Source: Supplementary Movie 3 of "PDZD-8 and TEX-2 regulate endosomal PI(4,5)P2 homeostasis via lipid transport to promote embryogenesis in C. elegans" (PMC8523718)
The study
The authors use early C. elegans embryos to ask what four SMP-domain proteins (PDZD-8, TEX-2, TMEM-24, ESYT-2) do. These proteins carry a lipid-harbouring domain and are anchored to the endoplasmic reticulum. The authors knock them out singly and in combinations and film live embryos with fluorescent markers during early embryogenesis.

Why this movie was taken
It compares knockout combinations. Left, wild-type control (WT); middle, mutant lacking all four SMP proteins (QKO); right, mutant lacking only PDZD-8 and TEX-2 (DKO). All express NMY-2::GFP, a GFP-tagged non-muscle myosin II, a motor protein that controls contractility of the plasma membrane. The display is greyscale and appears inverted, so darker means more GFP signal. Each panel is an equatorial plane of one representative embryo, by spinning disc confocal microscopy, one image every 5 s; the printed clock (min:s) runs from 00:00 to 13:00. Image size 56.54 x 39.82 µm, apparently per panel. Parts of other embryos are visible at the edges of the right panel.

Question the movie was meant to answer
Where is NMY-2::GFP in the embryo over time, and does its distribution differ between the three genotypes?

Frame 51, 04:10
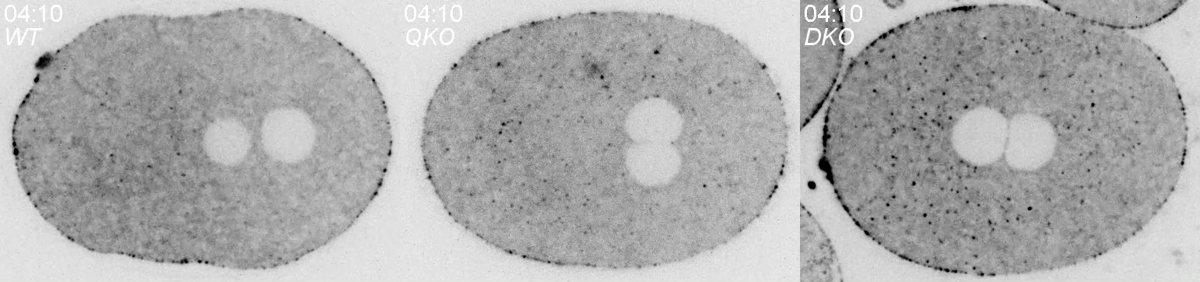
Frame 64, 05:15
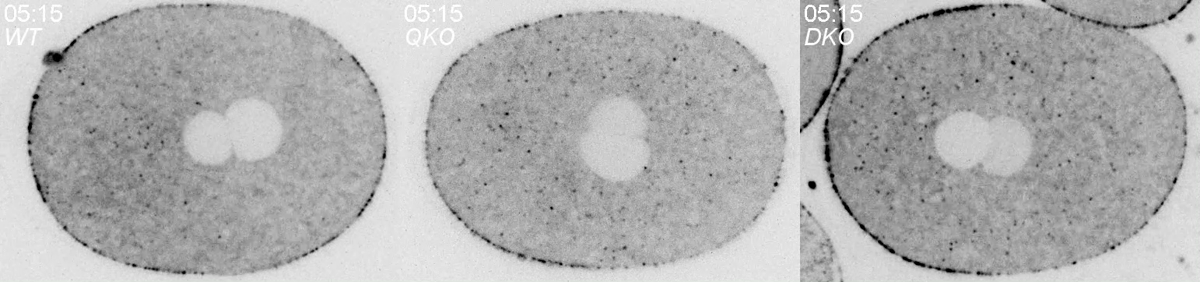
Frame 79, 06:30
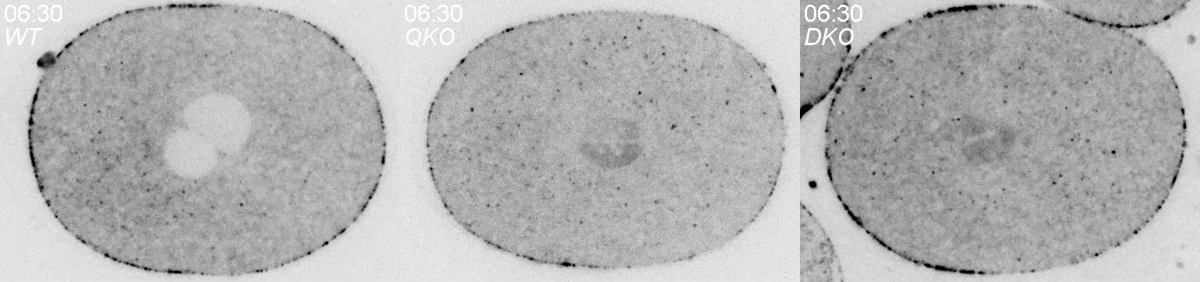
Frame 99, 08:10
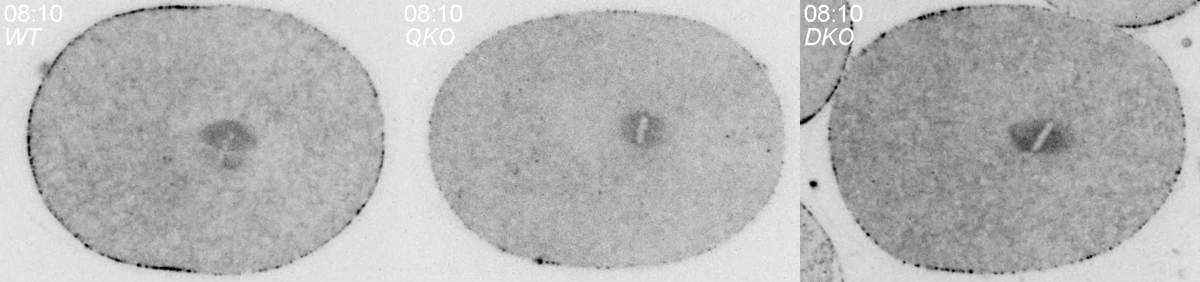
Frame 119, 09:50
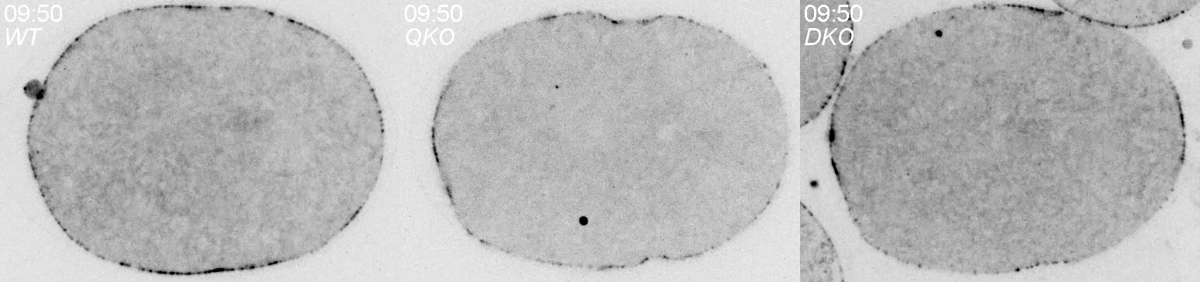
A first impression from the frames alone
DKO enters mitosis with the spindle transverse and turns it onto the long axis only after envelope breakdown. Seen: at 07:00 the two DKO chromosome streaks still run along the anterior-posterior axis, with the old pronuclear interface across it. An edge-on plate in this orientation implies a transverse spindle. The joined plate is oblique at 07:45, steeper at 08:10, and its halves separate along the long axis at 08:30. The WT pair has already tilted strongly by 05:55 and shows an upright chromosome streak by about 08:10. QKO nuclei are stacked across the axis from the start, so their interface already lies along it and little rotation is needed. Known: in wild type, nuclear-centrosome rotation usually occurs around or before envelope breakdown, and late rescue rotations occur when cortical pulling is altered. Inference: DKO had the same meeting-to-breakdown time as WT (about 2 min 40 s) but did not rotate. The notes recorded a steepening plate but not this delay. Altered cortical lipids, cortical tension or confinement by neighbouring embryos could each contribute.

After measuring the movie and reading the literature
One mutant worm embryo turned its spindle late
In the one filmed worm embryo lacking only the lipid-transfer proteins PDZD-8 and TEX-2, the division machinery was still crosswise when the nuclei dissolved and swung onto the long axis just as the chromosomes separated, a known kind of late correction that the paper's other embryos do not tie securely to these genes.

What cannot be settled comes first: there is one plain DKO embryo, no marked centrosomes and no series of wild-type angles, so a genetic cause is untested.

In the first division of the worm embryo the two pronuclei meet, and the pair with its centrosomes normally turns so that the spindle lies along the long axis. The first reader noticed that the DKO embryo had not turned when its nuclei dissolved. That is correct (1 of 1 plain DKO embryos).

From meeting until the envelopes leak, the DKO pair stays within about 10 degrees of the long axis, by two measurements. When myosin-GFP enters the nuclear space, the old interface stands upright and the chromosomes form pale lengthwise streaks. A lengthwise plate implies a crosswise spindle. From about 07:35 to 08:30 the plate swings from about 5 to about 80 degrees, with some frame-to-frame scatter, well above background. It splits at 08:20, before the swing is quite complete.

The contrast with wild type is weaker than claimed. That pair had turned only 47 to 49 degrees before its envelopes broke down, and finished afterwards. The QKO pair starts already stacked across the axis and cannot test rotation, as the reader noted.

Other embryos disagree. Of two embryos that lack both proteins plus UNC-26 and OCRL-1, one was nearly unturned (20 degrees) at first leakage and turned during breakdown. The other had reached about 76 degrees before its nuclei faded. The single control with UNC-26 and OCRL-1 reduced but both proteins present was on time (69 degrees). So late turning occurred in 2 of 3 testable embryos lacking both proteins, which speaks for a genetic effect, but only one is plain DKO. A QKO embryo in Movie 2 reached about 63 degrees before breakdown, and the QKO embryo of Fig. 3a has an upright plate. Three comparable mutants in Movie 7 range from under 20 to over 50 degrees about a minute after meeting; the fastest is crowded, against simple confinement. Variation between embryos is the best explanation.

The paper's figures for this experiment report no spindle angle. Fig. 3a nevertheless prints this embryo with its lengthwise chromosome streaks, commenting only on myosin. Supplementary Fig. 3 shows that all scored DKO embryos divided and their eggs hatched, so any such delay would be harmless. The behaviour is known: dynactin mutants miss rotation before breakdown and recover by anaphase onset (PMC5552355). 

A useful test is to track centrosomes in at least 20 embryos each of WT, DKO and QKO and compare the angle at breakdown. A genetic effect predicts larger angles in both mutants; variation predicts overlap.

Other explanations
1. Loss of PDZD-8 and TEX-2 makes late rotation more frequent, through cortical PI(4,5)P2, or endosomes moved by dynein (about 17%). For: 2 of 3 testable DKO-background embryos were late (Movie 3 DKO, Movie 4 right), against 0 of 1 unc-26;ocrl-1 embryo with both proteins, which reached 68-69 deg before its first leakage. Against: Movie 11 right, Movie 2 QKO, the half-turned WT; Movie 4 right turned much sooner after leakage (interface oblique by frame 75, upright plate by 81-82) than Movie 3 DKO. In addition unc-26;ocrl-1 loss and huge vesicles confound it. The cause was not tested. 
2. Squeezing by neighbours or mounting (about 8%). For: the DKO embryo touches neighbours, and Movie 4 right is surrounded by other tissue. Against: the Movie 7 L98W/I252W embryo is also crowded and turned fastest of its panel; bead spacers were used. Not tested by matched mounting. 
3. Optical or out-of-plane artefact (about 3%). Against: for a plate perpendicular to the spindle, a lengthwise streak leaves no longitudinal spindle component whatever its z tilt; the pair stays unturned in focus; the turn is seen frame by frame. For: no z-stack or centrosome marker, and before frame 92 the two chromosome sets are not yet one plate.

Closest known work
PMC5552355 (opened, passages read), nearest: p150/dynactin CAP-Gly mutants fail nucleus-centrosome rotation before NEBD, and spindle orientation recovers in prometaphase so that it is largely along the A-P axis by anaphase onset. Same: unturned at NEBD, aligned by about anaphase. Differs: genes; centrosomes tracked in many embryos; here the turn ran through metaphase in one embryo. It also ties these dynein functions to endosome transport, a lead only. Left as new: only that such a late turn occurred in a pdzd-8;tex-2 embryo. 
PMC10488725 (opened, passages read): spd-3 mutants fail rotation and are still misaligned at anaphase onset; rab-5 RNAi slightly reduces it. Differs: no full correction in the passages read. 
PMC11194556 (not opened, abstract opening): the cytokinetic ring rotates the whole cell into alignment. Differs: here the spindle turned inside the cell before cytokinesis. 
PMC5794175 (opened): spindle behaviour across nematodes; passages returned gave no timing of late rotation.

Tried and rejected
A covariance measure of streak angle failed by picking up noise; it was replaced by an oriented-line filter with a background null. That filter still locks onto the interface in some QKO and WT frames (for example QKO frames 78-84 and 86) and scatters in WT, so WT streak angles rest mainly on the montage. Automatic pair angles of a check for Movie 4 right (-30 to -47 deg) were wrong, as were QKO frames 71-74 and one Movie 2 frame (82, +25). I refitted Movie 4 right with a two-disc model, which reproduced DKO, WT and Movie 4 left. For Movie 4 right, fits before frame 52 have implausible separations (77-124 px) and are discarded; frames 52-64 have R2 0.73-0.86. Movie 11 right fits are weaker (R2 0.47-0.63) but agree with the montage; after frame 69 they fall back to -53 deg at 75, when the two nuclei can no longer be told apart. The Movie 7 triple mutant with wild-type pdzd-8 was not used because one nucleus leaves focus.

